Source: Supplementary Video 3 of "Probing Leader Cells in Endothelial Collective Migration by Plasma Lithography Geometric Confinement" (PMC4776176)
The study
The authors confine sheets of human umbilical vein endothelial cells (HUVEC) to cell-adhesive shapes made by plasma treatment of polystyrene. A PDMS blocker keeps part of the shape empty; removing it lets the sheet move into the cell-free region without scratching. They study leader cells, identified as edge cells with a large free perimeter due to lamellipodia, and the groups of cells behind them.

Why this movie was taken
It shows a trapezoidal "diverging" pattern, whose width increases in the direction of migration, for comparison with rectangular and converging patterns. Single panel, transmitted light (apparently phase contrast), no fluorescent marker and no drug treatment. The sheet enters from the bottom; the cell-free region is at the top, and the areas to the sides appear to lie outside the adhesive pattern. 119 frames; frame interval and total time are not given (experiments in the study ran up to 16 h). Scale bar 150 µm.

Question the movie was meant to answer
How do the cells at the leading edge and those behind them move, in speed, direction and coordination, when the available width changes along the path?

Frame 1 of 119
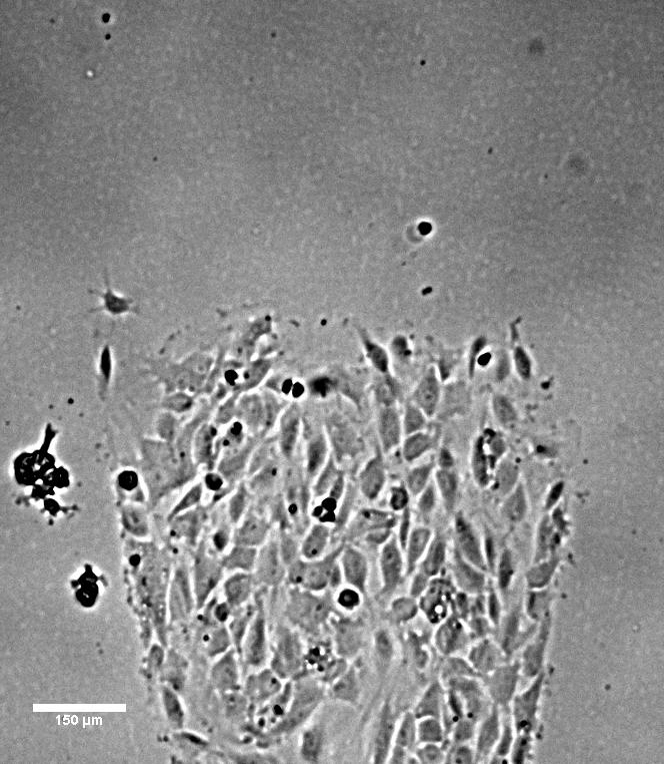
This is a sheet of human endothelial cells just given free space in a channel that widens ahead of them. From other work, HUVECs stay coupled through VE-cadherin junctions linked to actomyosin, and pull on the substrate through integrins. Losing a neighbour on one side frees an edge cell to build Rac- and Arp2/3-driven lamellipodia there; such a cell can become a leader, whose pull followers sense through the junctions. A diverging path tests whether that coordination holds when cells must also spread sideways, by moving apart, enlarging, dividing or drawing more cells from behind.

The sheet is nearly confluent, with closely apposed polygonal to spindle-shaped cells, many with long axes roughly along the channel. Its flanks are straight and already diverge, roughly 580 to 720 µm apart, so the adhesive boundary is holding the cells. The front is ragged: some edge cells are thin and spread, while a few spindle-shaped ones point processes into the empty region. These are candidate leaders, but one frame cannot show who advances. Two isolated cells lie beyond the front's left corner, probably stragglers attached separately. The dark, rounded bodies are probably dead or loosely attached cells, and the clumps outside the pattern probably cell aggregates or debris.

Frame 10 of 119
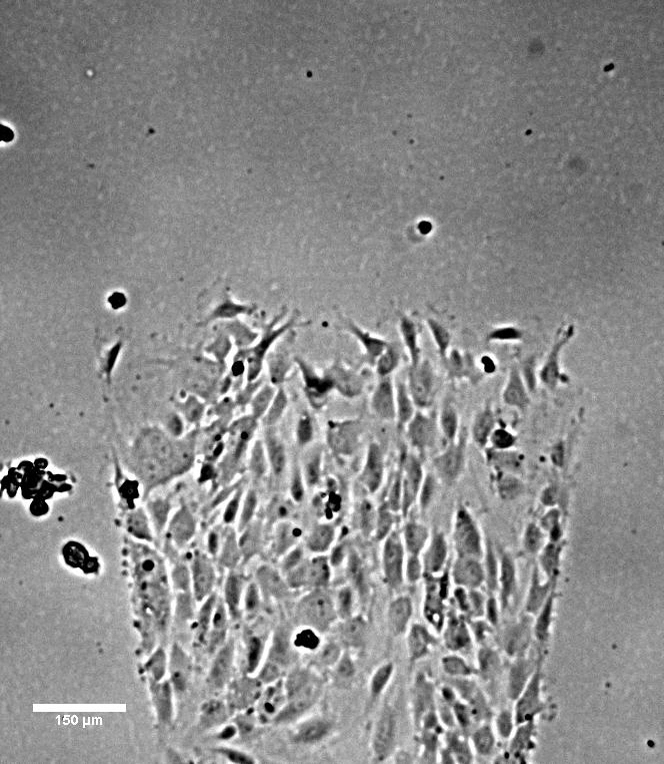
The edge cells are polarising and loosening from one another, while the sheet behind has barely begun to move. The front's left crest has gained only about 20 to 30 µm, and a large spindle-shaped cell deep in the right half is almost where it started. Along the front, several cells have drawn out into tapered or forked shapes with processes reaching into free space, probably actin-driven protrusions held by new integrin adhesions. Gaps between them leave the front more scalloped, so pull is probably concentrated at a few points rather than shared along the edge. At the right corner, an elongated cell now points forward and outward, toward the widening side, but none has established a clear lead.

The flanks stay on their original lines, so the boundary still confines the sheet. The upper of the two isolated cells has pulled in its spikes and become a compact ball; detachment, death or entry into mitosis could each explain this, and only later frames can tell.

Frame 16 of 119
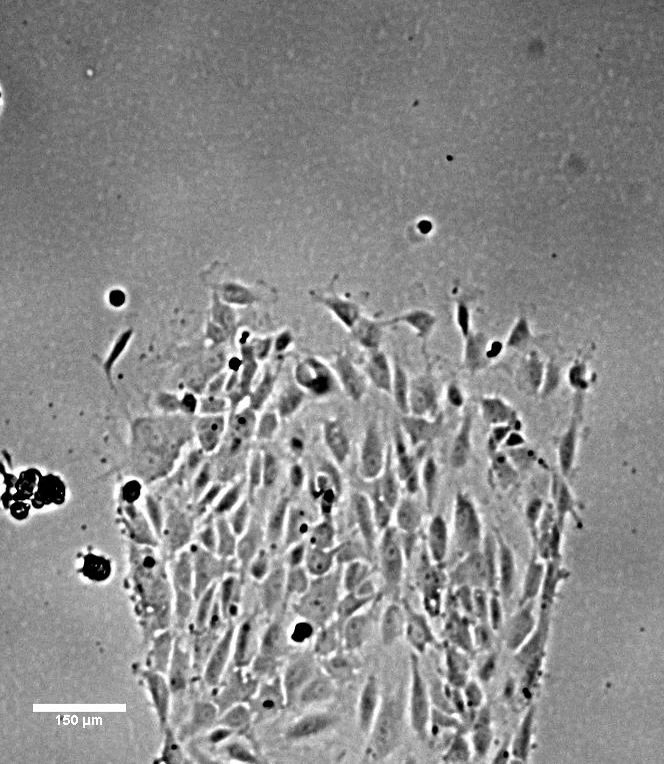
Candidate leaders are being sorted: protrusion alone does not keep a cell in the lead. The forked cell on the left of the front shortened into a compact body, and the elongated right-corner cell withdrew its process and rounded up. Probably their adhesions gave way and actomyosin pulled the processes in, though early mitosis or detachment could also explain the rounding at the corner.

Better placed is a pair left of centre, whose front cell moved roughly 50 to 60 µm forward and left while the cell behind followed closely, as expected if junctions transmit its pull. To its right, a spindle cell turned sideways, then spread into a triangle with a process reaching toward the pair. The left crest gained about 20 to 40 µm behind a thin lamella.

The large interior spindle cell moved only about 20 µm forward, so followers are now moving, but more slowly. The isolated ball has stayed round without dividing, making death or detachment somewhat more likely.

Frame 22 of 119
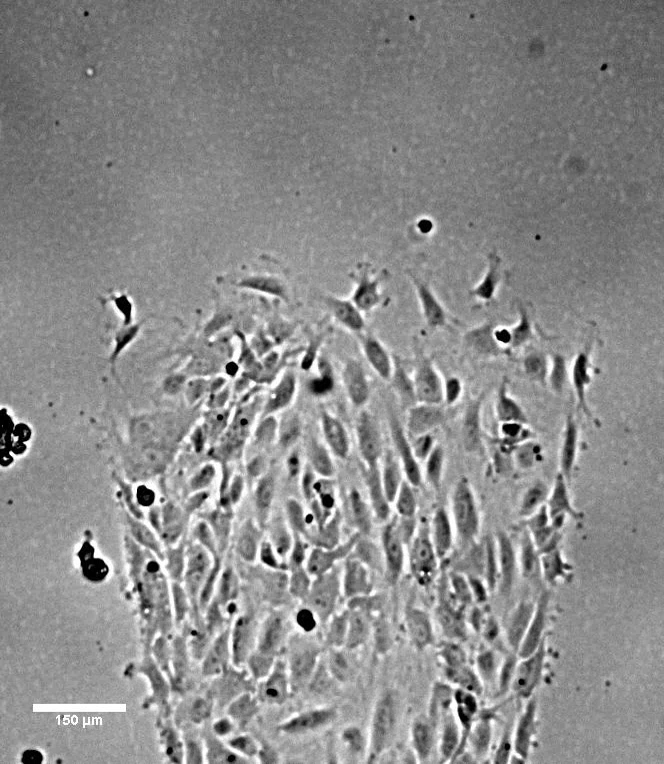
The front keeps advancing through a few mobile cells, now mainly on the right, where one spindle cell near the corner moved roughly 50 to 60 µm forward and toward the widening side. It has no clear contact with the cells behind, so it is scouting rather than visibly towing a group. The triangular cell beside it turned forward again, while the pair left of centre shuffled sideways and its foremost cell became compact and spiky. Direction is therefore still being renegotiated at the edge. The left crest cell mostly slid sideways behind its lamella.

The large interior spindle cell again gained only about 20 µm, and its central neighbours moved about 10 to 30 µm, still aligned with the channel, as expected of junction-coupled followers.

Two earlier guesses need correcting: the rounded right-corner cell re-elongated without dividing, and the isolated ball, round until just before this frame, abruptly spread beside its neighbour. Both probably had weakened adhesion that recovered, so neither was dead.

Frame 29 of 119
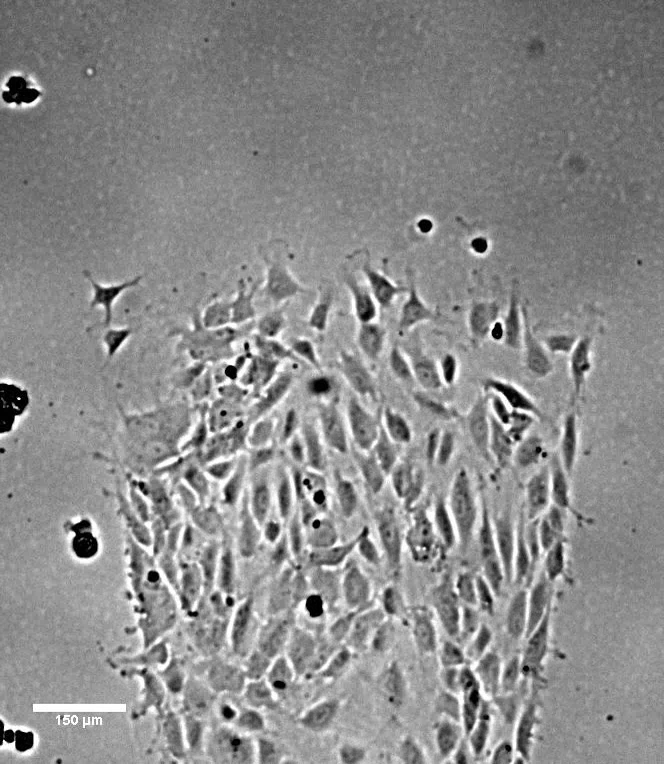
The front is still trading leaders rather than following one, and the scout shows the cost of running ahead alone. The right-hand spindle cell crawled roughly 40 µm forward and narrowed, then abruptly rounded up just before this frame, its body jumping about 30 µm further toward a thin strand left ahead of it. Its rear adhesions probably failed under contraction, so it recoiled toward its front anchor, although mitotic rounding remains possible. The left crest cell instead swung from sideways to forward-facing, spreading into a broad triangle behind a fan-like lamella. Right of it, the triangular cell slid back toward the former pair, so three edge cells now cluster, perhaps re-forming contacts.

Followers stay slow: the large interior spindle cell moved only about 10 to 15 µm, still aligned with the channel, and the broad, flat left-shoulder cell hardly moved. The isolated neighbours separated, the upper spreading into a star as the lower shortened.

One correction: a rounded body by the left flank, first grouped with probably dead cells, became angular and then lost its dark profile, so it was probably a living cell that respread.

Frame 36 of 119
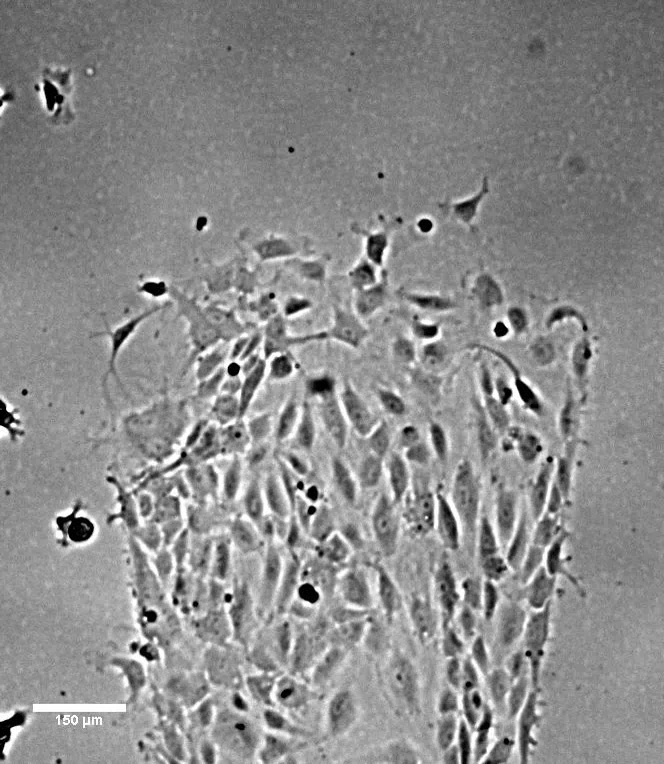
The front has now clearly produced a leader-and-follower unit: a column of three cells at mid-front, whose foremost cell moved roughly 60 µm ahead, though the solitary scout is still the farthest cell, about 70 µm beyond it. The two behind came along at roughly 45 to 65 µm, as expected if junctions transmit the pull. The triangular neighbour instead elongated across the channel, and the left crest cell gained about 55 µm, ending sideways.

The edge is outpacing the interior, where the large spindle cell moved only about 15 µm. A follower between them advanced about 70 µm, trailing a long process to its left neighbour, and a sparse zone opened behind it. Contacts are probably being stretched there, because too few cells arrive to fill the widening space.

The rounded scout respread without dividing and moved about 60 µm onward, so its rounding was probably a reversible loss of adhesion. The isolated cells turned back: the upper compacted beside the sheet's left corner, and the lower extended toward it. A clump that drifted in well ahead of the sheet, on its left, settled and began spreading a thin lamella, so it holds living cells that never belonged to this front.

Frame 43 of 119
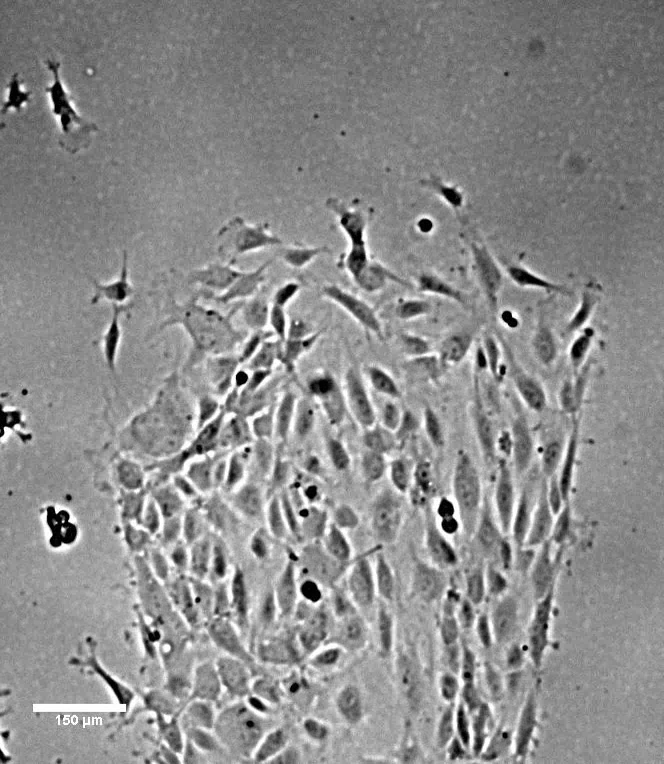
The sheet is now adding a cell as well as moving: just ahead of the large interior spindle cell's rear, a dark follower contracted, showed a bar across its middle, probably the metaphase plate, then split into two round daughters lying along the channel. One division adds little to a widening front, and the sparse zone persists.

At the edge, the mid-front column stayed joined; its foremost cell went about 55 µm forward and left behind a fan-like lamella, and its followers gained roughly 30 to 40 µm. The scout is no longer alone: the cell behind it stretched out and gained about 40 µm, with a thin process reaching toward it. The scout itself turned left and became compact, so contact has not made it a steadier guide.

The large interior spindle cell advanced only about 15 µm. The follower trailing a long process lost that tether and turned oblique, suggesting the stretched contact failed. A left-flank cell now extends well beyond the boundary, so confinement is not absolute.

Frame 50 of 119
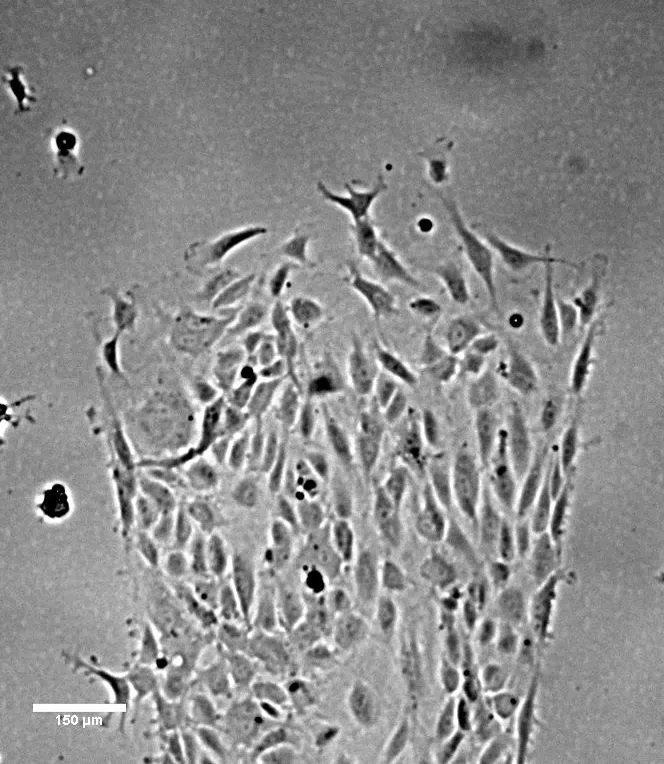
The leader-led front is broadening: cells behind the tip now polarise forward instead of merely following. The column's foremost cell advanced about 30 to 35 µm and split its lamella into two diverging arms. The second cell kept pace, while the third turned oblique and stretched. Behind them, an oblique spindle cell spread into a triangle with a process reaching toward the column, probably rebuilding a stretched link. The scout gained about 45 µm with its follower close behind, and a flat right-corner cell became a spindle with a long forward process. The left crest cell made no headway, narrowing into a sideways crescent.

Central followers moved about 20 to 40 µm, but the large interior spindle cell under 10, so pull reaches the interior unevenly and the sparse zone persists. The new daughters flattened almost immediately and realigned with the channel.

At the left flank, a rounded cell elongated along the boundary toward the isolated pair, whose upper member rounded briefly, then respread closer to the lower. Far ahead of the left corner, the clump that settled earlier has become two spread cells crawling toward the sheet; one abruptly rounded on top of the other, from mitosis or loss of adhesion.

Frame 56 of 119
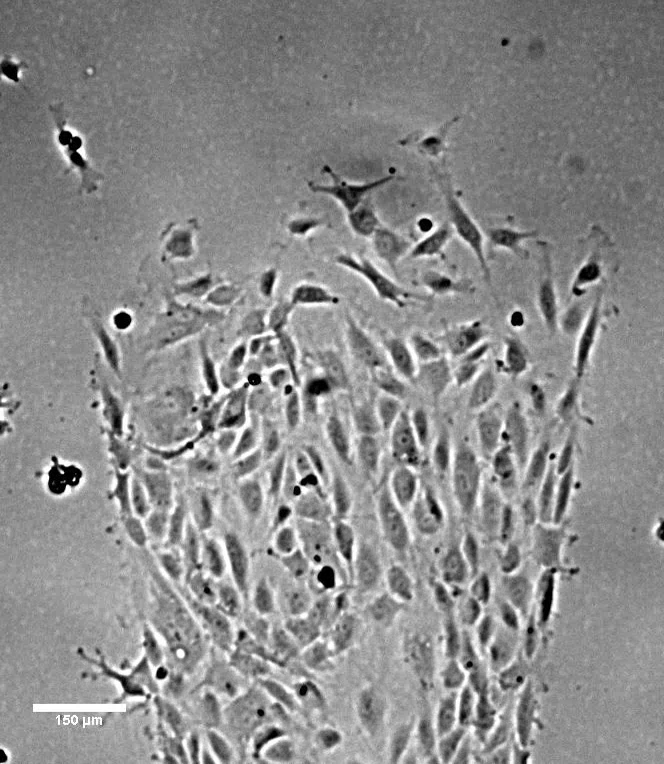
The advance now comes mainly from the right: the scout group, already the farthest cells, keeps going while the mid-front leader stalls. That leader's lamella became a wide T with arms pulling in opposite directions, and it gained only about 10 to 15 µm. Its two followers moved about 25 to 30 µm and closed up behind it, probably because pull split both ways gives little net forward force. A third cell polarised and travelled roughly 70 µm to join the column, so followers can be recruited rather than only towed.

The scout and its follower each advanced about 40 µm, still close together. A right-corner cell gained about 45 µm behind a lamella, while the left crest cell slid roughly 80 µm outward with no forward gain, using the widening space. The large interior spindle cell moved only about 10 to 15 µm.

One correction: the oblique cell did not rebuild its link; it narrowed again and stayed separate. The upper isolated cell beside the left corner suddenly rounded up. Of the two cells settled far ahead of that corner, the rounded one stayed round for several frames and has just become two smaller round bodies side by side, so it was probably in mitosis.

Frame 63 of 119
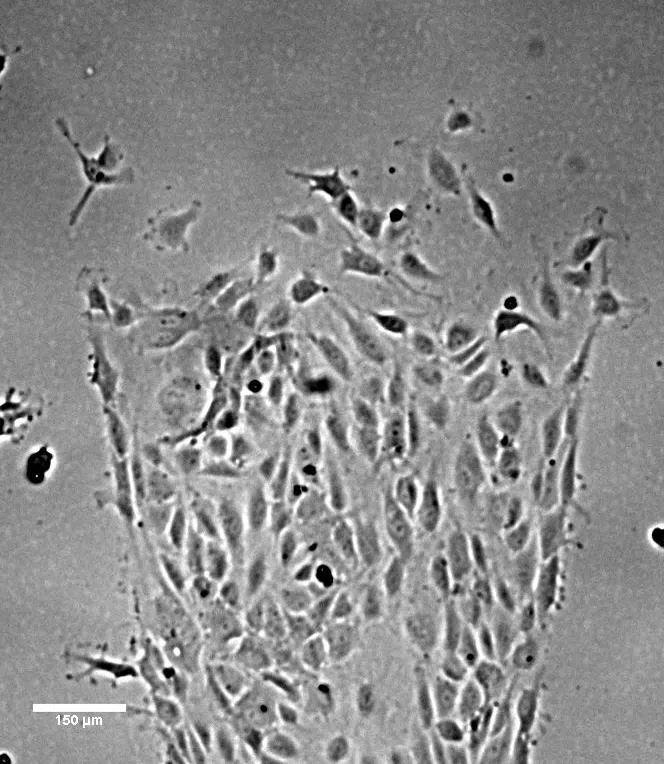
The right-hand scout group now carries the advance, and the cell behind moves faster than the one it followed. The scout went about 35 µm forward and drifted outward, while its follower advanced about 85 µm, first drawing out a long tail, then pulling it in, probably as rear adhesions released under actomyosin tension. A third cell fell in behind.

The stalled mid-front leader broke its symmetry: its right arm withdrew and it went mainly left, gaining only about 15 to 20 µm forward. Its two followers turned the same way, so the column stays coordinated but now spends movement sideways. Behind it, the oblique cell broadened forward, trailing thin fibres, and a central follower advanced about 50 µm into the sparse zone.

Cells along both flanks advanced in files; on the right, several gained roughly 40 to 60 µm, one spreading outward. The rounded isolated cell flattened as a single cell and slotted into the sheet's left corner, so it neither died nor divided. The large interior spindle cell moved under 10 µm. Far ahead of that corner, the cells settled from the drifting clump respread, one with long branching arms; they already occupy space the left front has yet to reach.

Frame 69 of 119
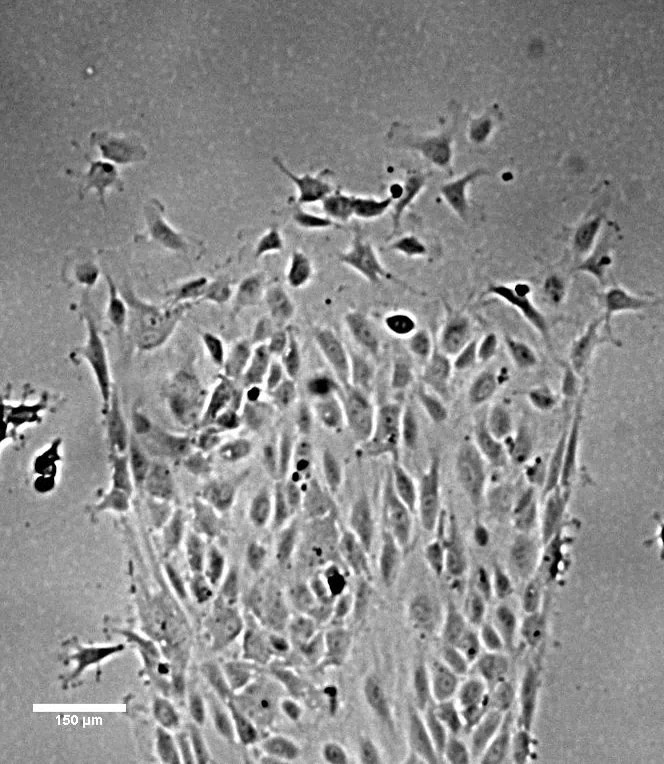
The lead has stalled and the front is fanning sideways. The scout drifted about 35 µm outward and slipped back slightly, while its follower gained about 30 µm and stopped beside it, spreading a broad lamella the opposite way. Each probably extends where it has free edge, so neighbours pull apart. The third cell turned inward and forked.

The mid-front leader gained nothing forward. Its followers caught up and lined up with it across the channel, so the column has become a row, still joined but without a common forward direction. At the left corner, the foremost flank cell advanced about 40 µm and rounded over its lamella, the next cell stretching after it, while the crest cell turned without advancing; right-corner cells moved about 25 to 40 µm forward and outward.

Behind the left shoulder, a dark oblique strand of stretched cells broke into compact cells, probably releasing tension. The large interior spindle cell barely moved. Two slim followers on the right, side by side since well before this interval, broadened together. A dark mid-front follower contracted, either entering mitosis or loosening. The branched cell ahead of the left corner withdrew its arms and now lies as one of two flattened cells there.

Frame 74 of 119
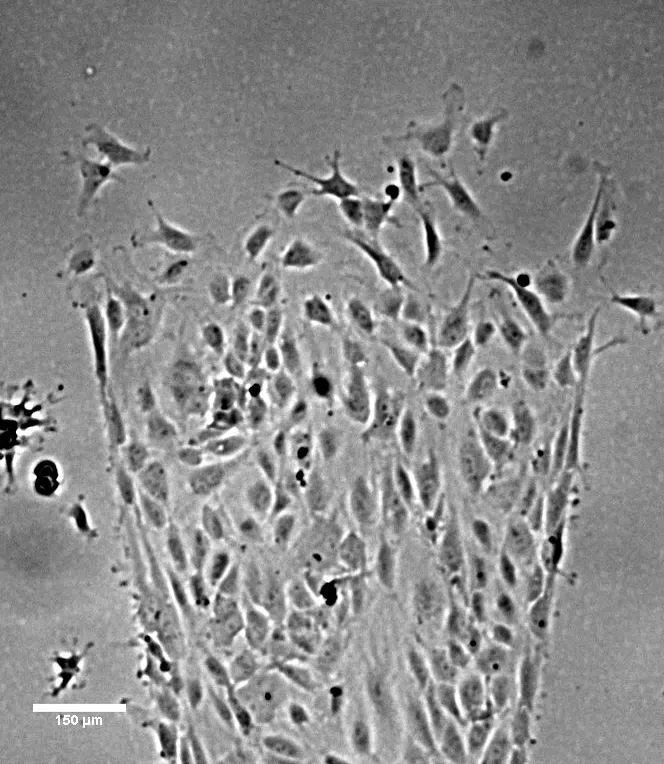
The front remains stalled and fanned out, while the sheet gains one cell and sheds two at its left flank. The contracted follower behind mid-front was in mitosis: it pinched into two round daughters lying across the channel, which flattened at once, so this division adds width rather than length.

On the left flank, a cell already stretched outside the pattern lost its last strand and shrank to a spiky body, and higher up a small cell that had pushed a foot over the boundary drew out a thin neck and came away. Probably their junctions gave way before their adhesions; confinement is leaking there.

The mid-front leader slid roughly 35 µm back toward its row while its left process held its ground, so contact with neighbours probably outpulled that protrusion. The scout stayed put, but its follower turned its lamella forward and gained about 15 to 20 µm. At the right corner, one cell advanced about 55 µm to join an elongated neighbour. Interior followers moved only about 10 to 15 µm.

One correction: the dark strand behind the left shoulder drew out again, then recompacted, so its earlier break-up was probably one turn of recurring tension, not a lasting release.

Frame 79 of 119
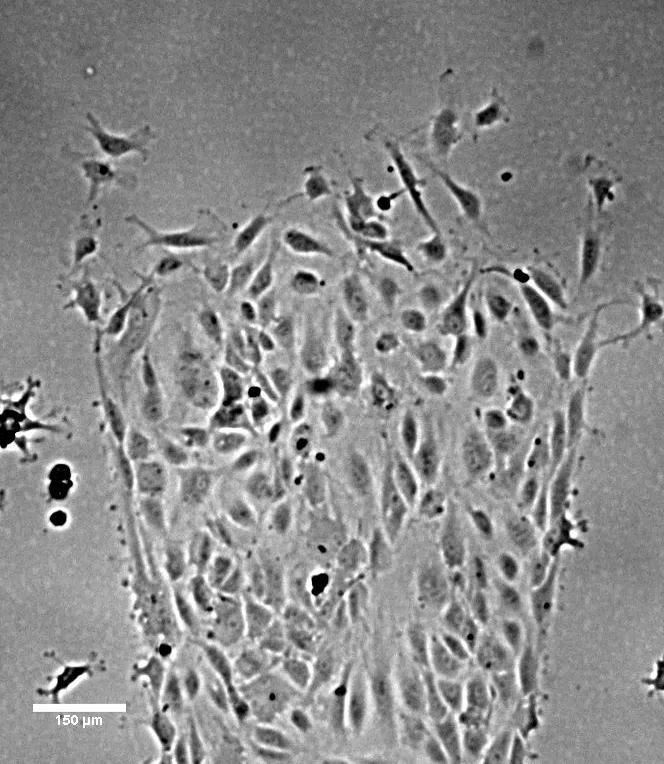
The followers are now catching up with a front that still cannot hold a lead. Central cells behind mid-front advanced about 25 to 50 µm, against 10 to 15 µm previously, closing up behind the stalled row. Probably they are crawling themselves as well as being pulled, since the mid-front leader lost its left process and slid roughly 50 µm back and rightward. Its left neighbour moved about as far into the vacated place.

The scout gained about 30 µm, but its follower's lamella collapsed to a thin strand, while the cell behind stretched into a long spindle. At the right corner, two neighbours traded places, one advancing about 55 µm as the other slipped back. A left-flank cell pulled in its long tail and moved about 70 µm forward, then spread at the corner, suggesting stored tension was released.

Confinement is leaking on the right too, where a dark cell now bulges past the flank. Of the two cells shed earlier on the left, the small upper one abruptly rounded up; reversible adhesion loss, mitosis and death all remain possible. The lower one kept its spikes and elongated, so it is alive.

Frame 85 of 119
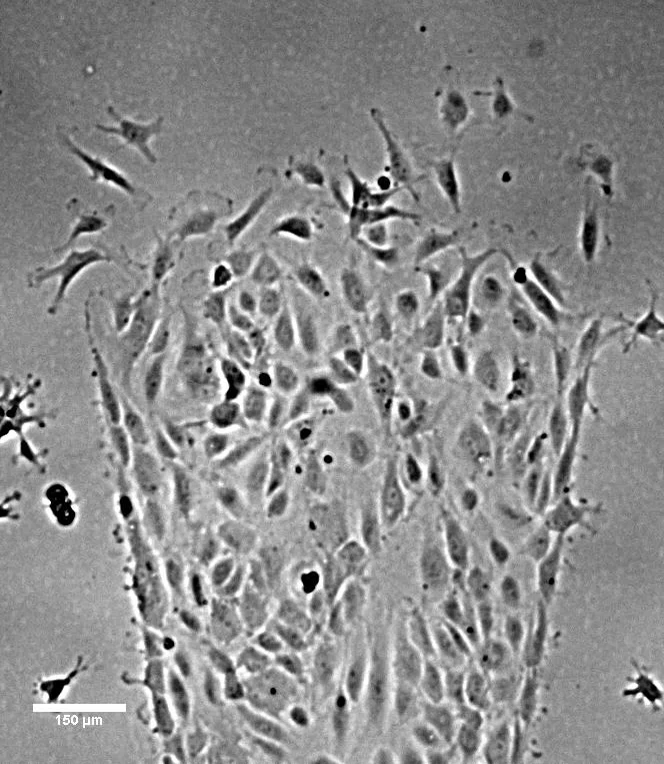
The front has begun moving again, but on both sides at once rather than behind one leader. Left of mid-front, the former crest cell, stretched across the channel, swung forward and inward and spread a fan-like lamella; two neighbours advanced about 30 µm alongside it. The scout and its follower gained about 20 and 30 µm, while the long spindle behind pulled in its tail and moved about 40 µm, probably by releasing rear adhesions. The mid-front row contracted into a crossed cluster with little net gain. Two right-corner cells advanced about 35 to 40 µm in file, and left-corner cells went forward and outward. Of the two cells settled ahead of that corner, one drew out into a long spindle and parted from the other.

Central followers gained mostly 10 to 30 µm. One slim follower contracted onto a broader neighbour, then the two lay side by side again, more like overlap than division. A left follower rounded abruptly; mitosis or detachment is possible.

Two updates: the right flank's bulging cell lay down along the boundary, then spread outward again, and the rounded body off the left flank, probably the small shed cell, vanished as one appeared about 100 µm away against the flank, suggesting drift after detachment.

